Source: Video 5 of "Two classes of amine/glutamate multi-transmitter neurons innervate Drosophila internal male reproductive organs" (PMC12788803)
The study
The authors map the motor neurons that innervate the internal male reproductive organs of adult Drosophila melanogaster, the transmitters and receptors used there, and what silencing these neurons does to male fertility.

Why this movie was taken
It is one of several calcium recordings of muscle activity in these organs. The flies carry MHC-GCAMP8m, a calcium sensor expressed in muscle under the myosin heavy chain promoter (shown in grey, brighter when calcium rises). No neuronal silencing or drug is mentioned. The caption says the field is the junction of the seminal vesicle (SV) and ejaculatory duct (ED), and pairs it with Video 4, another recording of this junction. There is a single panel, with no labels, clock or scale bar. The frame interval is not given. Nothing in the frames says which part is SV or ED, and the match to this caption rests on the file number.

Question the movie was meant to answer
Where and when does muscle calcium change in this region, does the tissue move with it, and does this look alike each time?

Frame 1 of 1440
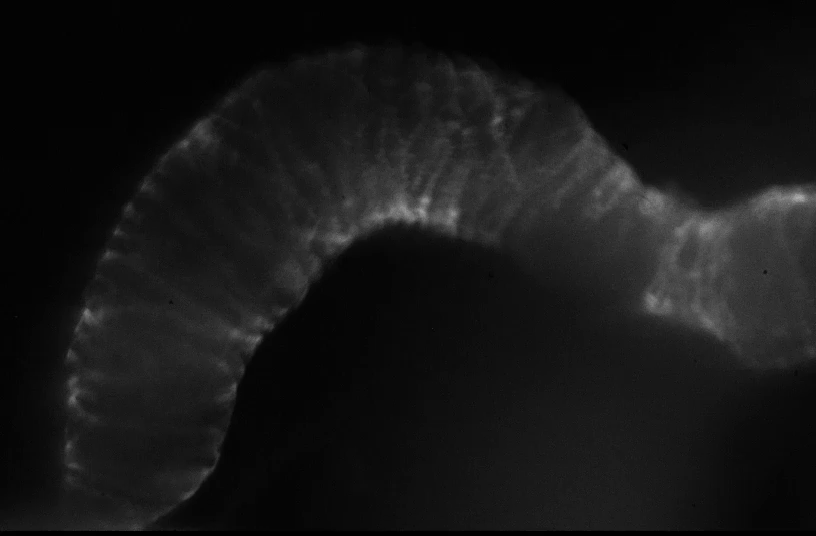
The muscle coat of this stretch of the male tract gives a low calcium signal over most of its area, but a single frame cannot tell resting fibres from weakly active ones or from fibres still clearing an earlier event.

In male flies, the seminal vesicles store sperm arriving from the testes, and the accessory glands make seminal fluid. Both empty into the ejaculatory duct, whose muscle helps drive the mixture toward the ejaculatory bulb during mating. Motor neurons supply this muscle. When a fibre is excited, cytosolic calcium rises, troponin frees the actin filaments for myosin, and the fibre shortens. MHC-GCAMP8m reports that calcium step, and movement of the wall reports the force that follows.

Here narrow muscle bands run across a wide, curved tube, mostly around its circumference, so their shortening should squeeze the lumen. The tube narrows to a neck that joins a second, wider compartment; which is vesicle and which is duct cannot be told from the frame. The regularly spaced bright points along its margins are probably fibres seen edge-on, and the brighter inner bend and neck may reflect denser or overlapping muscle as easily as higher calcium. The recording can now test whether calcium rises locally or spreads, and whether the wall constricts with it.

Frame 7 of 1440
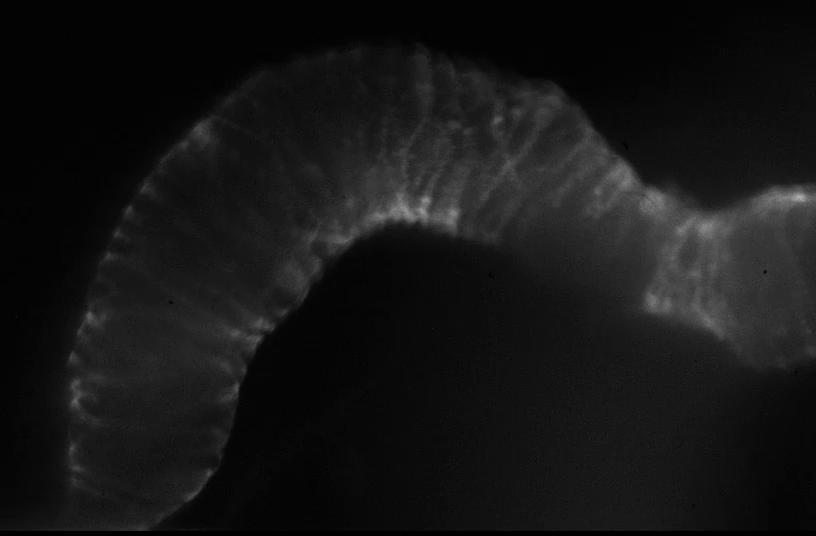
Calcium is rising in a few individual muscle fibres, mainly on the side of the bend toward the neck, while the rest of the coat stays level or dims a little. One long band crossing the top of the bend and an oblique band nearer the neck, faint or indistinct at the start, now stand out along much of their lengths. The oblique one brightens by about half, whereas the neck itself fades slightly, most clearly at its corner on the inner side of the bend. Because neighbouring fibres remain dim, a general focus change is a poor explanation, though small tissue movement could sharpen some bands.

This patchy recruitment suggests that fibres can be activated separately, with excitation spreading along a fibre more readily than into its neighbours. Motor input or spontaneous muscle activity could start it; the sensor cannot tell which. The wall forms a slight shoulder beside the oblique fibre, perhaps from early local tension, but the tube has not clearly constricted. The bright inner bend barely changes, which fits denser or overlapping muscle there.

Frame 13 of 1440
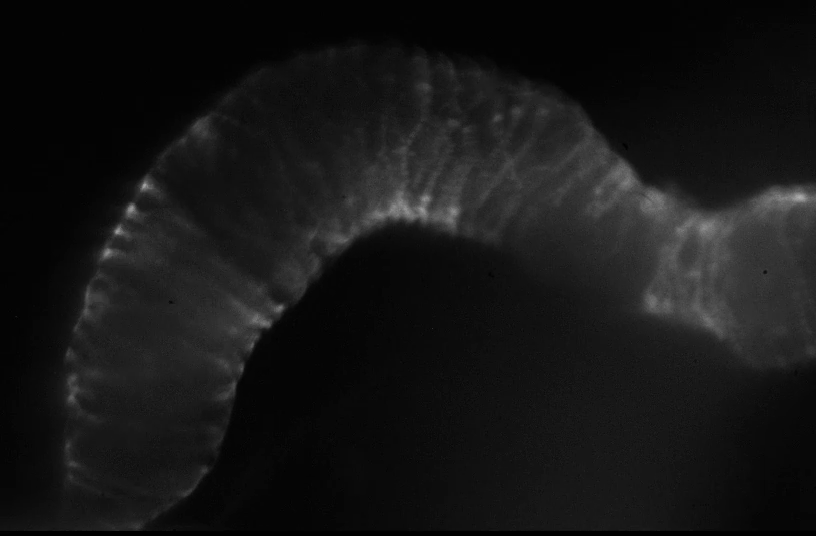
A block of neighbouring circumferential fibres has now been activated together on the limb of the tube farther from the neck. Calcium there is little changed at first, then jumps. The bands brighten at their outer-margin ends and across the wall to the inner margin, with an abrupt border against the dim muscle toward the bend. That sharp edge argues against a focus change. The block lights up too quickly to show whether one fibre led. Shared motor input or fast electrical coupling within the group could explain this, so the earlier idea that excitation stays mostly within single fibres does not hold here.

Meanwhile the oblique fibre near the neck fades and the wall shoulder beside it flattens, supporting the guess that the shoulder reflected brief local tension. The newly active stretch is only beginning to narrow, by about 2%, while the whole limb swings slightly outward. Force is evidently just starting to follow the calcium. The neck takes no part and goes on dimming slowly at its inner corner, so this is not one wave sweeping the whole tract.

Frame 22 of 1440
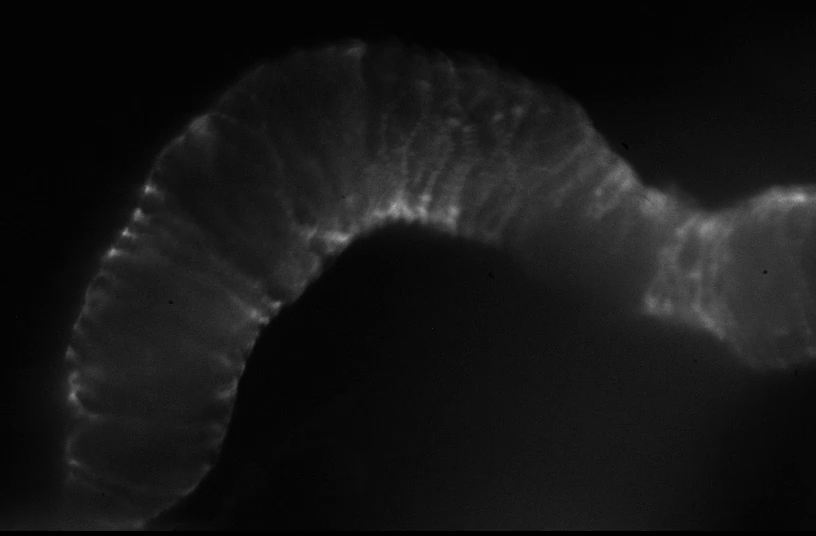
A second group of neighbouring fibres has now fired, a wedge crossing the top of the bend, while calcium in the first group on the far limb drains away. The wedge is dim at first, then brightens abruptly from outer to inner margin, with a crisp border against the darker muscle on its neck side. It is already fading slightly by the end. The long band on its neck side that stood out earlier also weakens.

The muscle between the two groups stays dim throughout, so excitation apparently skipped it. That argues against a simple wave passing from fibre to fibre. Separate motor branches, or independently excitable groups of coupled fibres, would explain it better, though this movie cannot tell them apart.

The first group's force now shows. The far limb has narrowed locally by about 7%, with both margins drawn in, and this squeeze is deepest as the calcium there is already falling, as expected when tension follows calcium. Over the quiet stretch next to it the outer wall bows outward. Relaxed muscle is probably yielding as contents are displaced from the active muscle on either side. The neck takes no obvious part.

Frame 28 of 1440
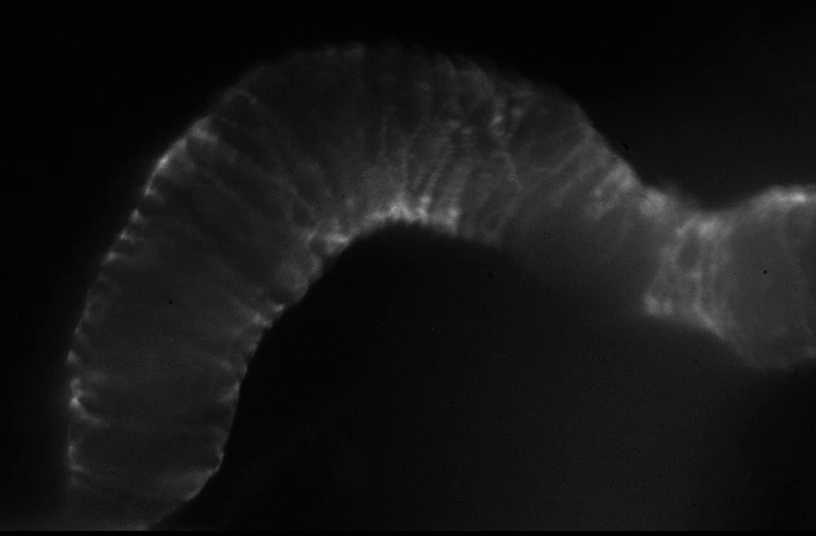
The stretch of muscle that stayed quiet between the first two active groups has now fired. Its fibres are dark at first, then their calcium jumps in a single step. The outer margin brightens and several bands appear across the wall toward the inner bend, while the wedge over the top of the bend dims until its sharp border is lost. The skipped muscle was therefore excitable all along, and the order so far (far limb, top of the bend, then the muscle between) fits separately triggered groups better than one travelling wave. Delayed spread from a neighbouring group remains possible.

The outer wall that had bowed over this stretch is moving back in, as expected if its fibres are taking up tension, although the narrowing is still under 1%. The far limb, whose calcium has largely cleared, is already widening again. Toward the neck, a branching pair of bands, including the oblique fibre, looks slightly more distinct, but the oblique fibre is no brighter, so slight movement probably explains it. The neck stays outside this sequence.

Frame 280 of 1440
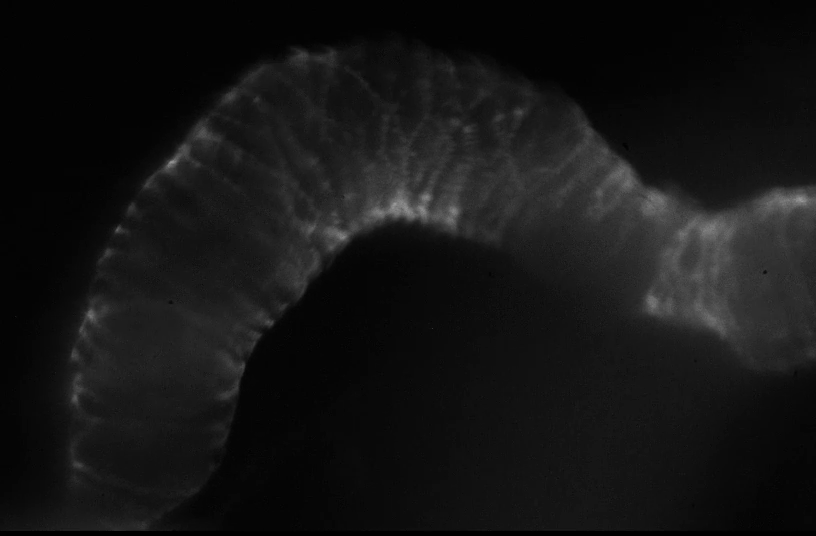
The muscle coat is still active many cycles later, with the same division of labour: groups of fibres take up calcium in a single step, then clear it over roughly 20 frames. The far limb has fired about every 50 frames since frame 112, and its pulses have not weakened, so calcium removal is keeping pace with the repeated firing.

The order is not a copy of the earlier one. The middle of the far limb starts active and fades gradually. A single thin band then lights at the top of the bend, ahead of its neighbours. The stretch between fires next, at almost the same time as a small patch farther down the limb, leaving dim muscle between them. Last, a broader set of fibres around that first band brightens as the lone band fades. Two separated patches rising together, and a variable sequence, support several independently triggered sites, whether motor terminals or spontaneously active fibres.

Each strong firing narrows the tube locally by a few per cent, and it widens again as calcium clears, so this activity probably sustains tone or stirs the contents more than it expels them.

The neck keeps its own, slower rhythm. A spot at its corner on the inner side of the bend brightens and fades smoothly about every 50 to 60 frames, apparently a calcium rise because the spot hardly moves, and it is not locked to the firing of the tube.

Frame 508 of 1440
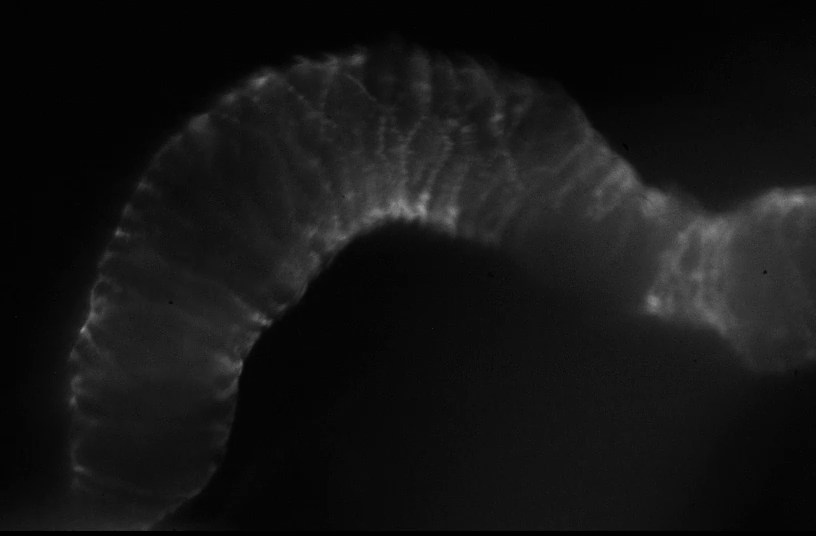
The coat is still firing in separate groups of fibres, and this cycle resembles the first one recorded, with the far limb and the bend active while the stretch between them stays dim. After a quiet spell, a small site on the far limb's outer margin and a thin band at the edge of the bend light together. A patch farther down the limb follows, and calcium rises almost at once in bands at the top of the bend. From there the active zone widens within a few frames toward the limb, and reaches the neck side last as the limb begins to fade.

That stepwise recruitment across the bend suggests that excitation can pass between neighbouring fibres within a group, though motor terminals firing in sequence would look the same. The separated starting sites still argue against one wave along the tube.

The firing part of the bend narrows by about 4%, while the quiet stretch beside it swells by about as much and its outer wall bows outward. Contents are probably being pushed from contracting muscle into the relaxed stretch next to it. The tube shows no lasting change in resting calcium and has so far lost little calibre. At the neck, another slow rise is building at the inner corner, independent of this cycle.

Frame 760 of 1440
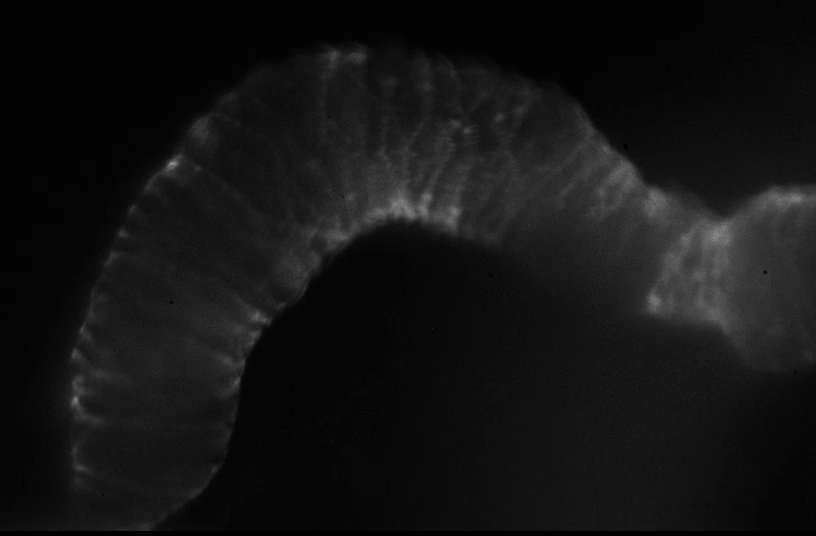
The far limb has passed through a burst and then weakened. From about frame 500 to 680 it fired every 25 frames or so, twice as often as before; since then only feeble, partial events appear there.

Now the lead has changed: the stretch that earlier stayed dim or fired late is among the first to respond. After a mostly quiet spell, calcium rises at a small site on this stretch's outer margin, nearly together with a band at the inner margin of the far limb. The outer site then strengthens and a narrow band emerges across the wall, while muscle on either side stays dim. Only afterwards does a thin band light at the top of the bend.

The changing leader argues against one fixed pacemaker site in the tube and fits several sites that can each trigger activity, whether nerve terminals or spontaneously active fibres. Excitation may start at the fibre's outer end and run inward, although fibres seen edge-on would also reveal a calcium rise sooner. With so few fibres active, the wall barely moves.

Between events the middle of the far limb is now about 5% narrower than at the start. Retained tone, lost contents or slow rotation could explain that. The weaker firing could reflect fatigue or reduced drive. The neck pulses on slowly, and its notch beside the second compartment is deepening.

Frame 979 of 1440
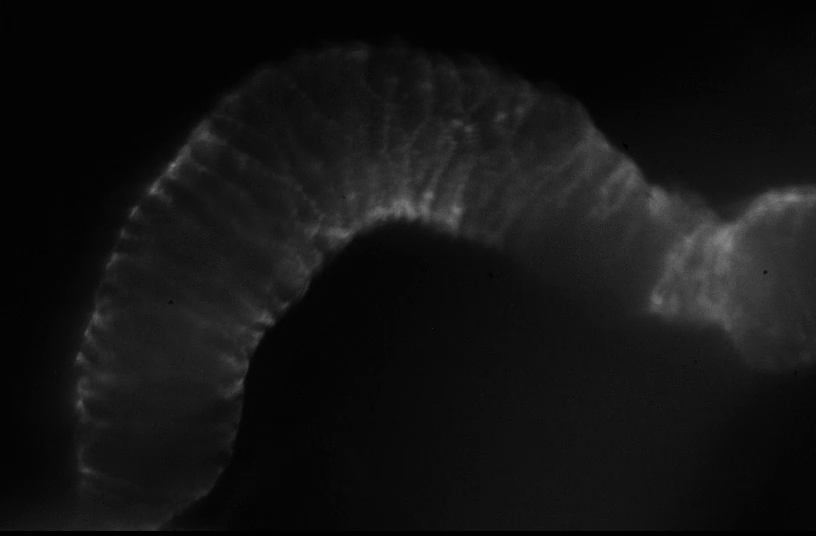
The stretch between the far limb and the top of the bend now fires as a whole block, where last time it managed only one outer site and a narrow band. The top of the bend fires first, and a small site on the far limb's outer margin also brightens and fades, while this stretch stays dim. Its calcium then jumps in one step: a run of fibres lights along the outer margin, with bands crossing the wall. The active group broadens slightly, then begins to dim.

A site at the inner bend brightens in the same step, so this event does not support my earlier suggestion that excitation starts at the outer end and runs inward, though fast conduction could hide an order. How many fibres join evidently varies, as it would if motor drive or coupling within the group fluctuates.

The bowed outer wall flattens as these fibres fire and the tube narrows there by about 3 to 4%, again linking calcium to local tension. The far limb sits slightly inward of its earlier position and its events remain weaker than before.

The neck now carries what looks like a slow wave. A rise at its inner corner near frame 892 is followed by brightening across the neck bands, which reaches the side next to the second compartment about 60 frames later. That is far slower than the jumps in the tube, and band movement may contribute to it.

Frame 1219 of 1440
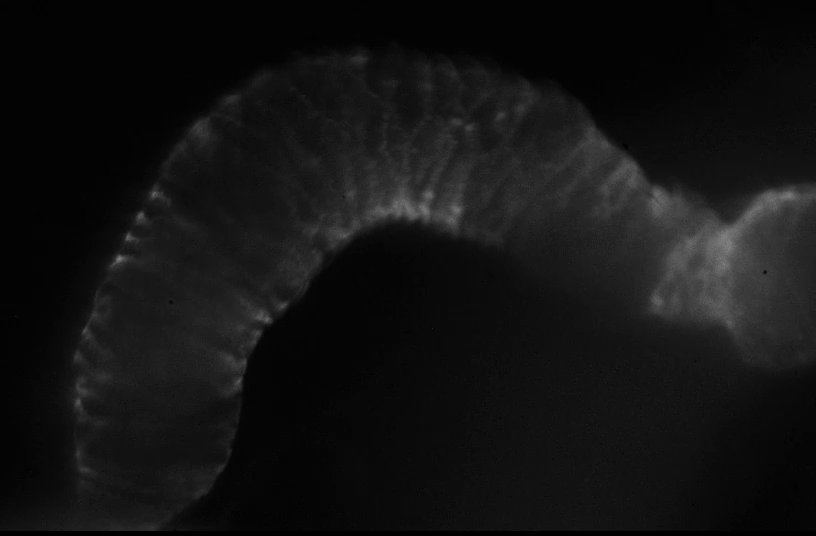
The coat is still firing in separate groups, and the latest block sits just farther down the limb from the stretch that fired whole in the last note. A lower patch of the far limb is active first and fades, and a thin band then lights on the limb side of the bend. Next, about four neighbouring fibres jump together at the outer margin, with a weaker rise at the inner margin. Their calcium then drains more slowly, as expected if release is abrupt and pumping back into stores takes longer.

The stretch toward the bend stays dim, and the new block ends roughly where the previous one began. This is the same border that separated the first two groups to fire on this limb, so the division looks fairly stable, perhaps set by motor branches or by limits of electrical coupling.

The wall over the firing fibres draws in by only about 2%, so such a small group adds local tension with little squeeze on the lumen. The far limb regained stronger events around frames 1072 and 1099, though still below the earlier burst, so its muscle can still respond. Its middle has meanwhile become narrower even between events. Slow rises continue at the neck about every 60 to 75 frames, while its notch deepens and its bands shift toward the second compartment.

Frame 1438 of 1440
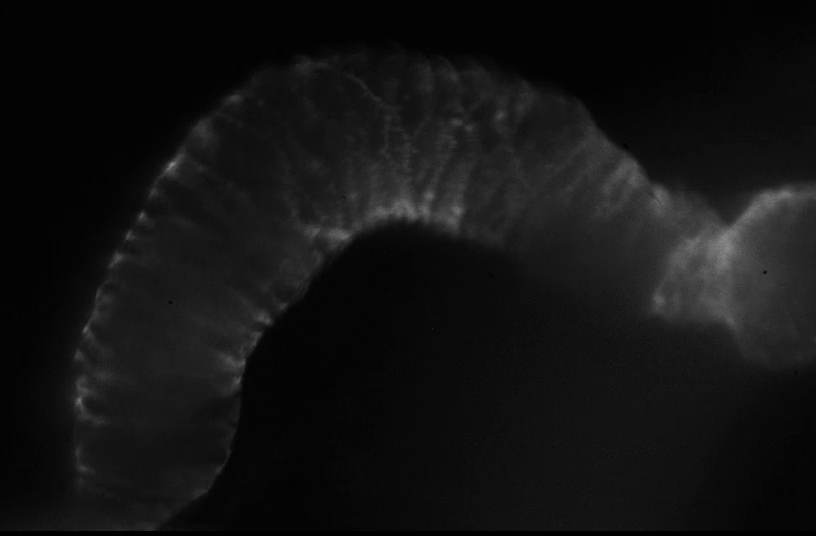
The coat ends the recording still firing in scattered groups, and this last cycle repeats the order of the first: far limb, top of the bend, then the stretch between. After a quiet spell, calcium rises in one step at a few outer-margin sites and at the inner margin of the far limb. As these fade, a thin curved band lights at the top of the bend. The outer margin of the stretch between then brightens, with faint bands running inward.

With the other sequences seen, this return to the first order may be chance; linked motor drive or delayed coupling could also bias it, and this movie cannot separate them.

One of the four fibres that last fired together now brightens well above the others, so that block is not an all-or-none unit. Activity still stops at the border with the next stretch, so the border holds while the number of fibres joining within it falls. The far limb's events are now sparse and weak.

The wall hardly moves, so calcium activity this sparse probably adds local tension without expelling contents. The neck remains the steadiest rhythm in the field, with slow pulses at its inner corner about every 60 frames and brightening that passes across it toward the second compartment.

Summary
Two muscle behaviours share this field. In the curved tube, the coat works as local groups of fibres rather than one ring-squeezing wave. When a group is excited, its MHC-GCAMP8m calcium signal jumps within a few frames, then drains over roughly 20 as calcium is presumably pumped back. In the first cycle the far limb fired by frame 13, the top of the bend by frame 22, and the skipped stretch between them by frame 28. Similar patchy activity recurred with changing leaders. The neck instead shows a slow rhythm: a spot at its inner corner brightens by roughly 10 to 35% about every 60 frames, throughout the movie and not in step with the tube.

Force follows calcium. A strong event narrows its own stretch by about 3 to 7%, with a delay of about 6 frames, while quiet muscle beside it can bow outward. The tube changes over time. The far limb's events average about half their earlier size after frame 680, and its middle ends about 8% narrower even between events. The neck's notch deepens and its bands move toward the second compartment. Tone, lost contents or rotation could explain these shape changes. The source of excitation, motor input or the muscle itself, stays unknown.

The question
Largely answered. Calcium rises abruptly in patches along the far limb and bend, and slowly and repeatedly at the neck. Movement accompanies the strong events: the far limb narrows by frame 22, the bend near frame 508, and the stretch between near frame 979. Weak events barely move the wall. No wave swept the tube and no expulsion of contents was visible.

The events are not identical. Sudden rise and slower decay recur, but order (frames 280, 760), number of fibres and intervals vary. The border between the far limb and the next stretch persists through both halves of the movie, although the far limb breaks into smaller active patches later. Without a clock, rates are unknown. Without labels, I cannot assign activity to SV or ED. The authors' captions describe uncoordinated activity in the SV (Video 6) and peristaltic waves of the ED starting at this junction (Video 4), which would fit the patchy tube and the slow neck, but that match is a guess.

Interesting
1. The neck may hold a slow pacemaker. Its inner corner pulsed 23 times, about 61 frames apart (standard deviation 12). In the second half brightening often passed from the corner across the neck toward the second compartment, most clearly from about frame 890 to 960. High confidence in the pulses, moderate in the travel, low in the cause, because band movement could add to it. Test: image the neck with a calcium-independent muscle marker, then cut the nerve or block transmission.

2. Far-limb firing changes mode. It fired about every 50 frames from 112 to 346, paused until 466, fired about every 25 frames from 502 to 679, then weakened, with partial recovery near 1072 and 1099. Resting signal there stayed level, so bleaching is a poor explanation. Bursting drive, fatigue or altered coupling could cause it. High confidence in the change, low in the cause. Test: stimulate the motor nerve directly before and after a burst.

3. A thin, curved, beaded band at the top of the bend lights again and again, including near frames 199, 286, 505, 616, 955, 1021 and 1435. It sometimes stands out with few neighbours, as at 1435, and sometimes joins a broad group, as at 505. It may have its own motor branch or a low threshold. High confidence in the recurrence, low in the cause. Test: image motor terminals alongside calcium, then silence or ablate that input.

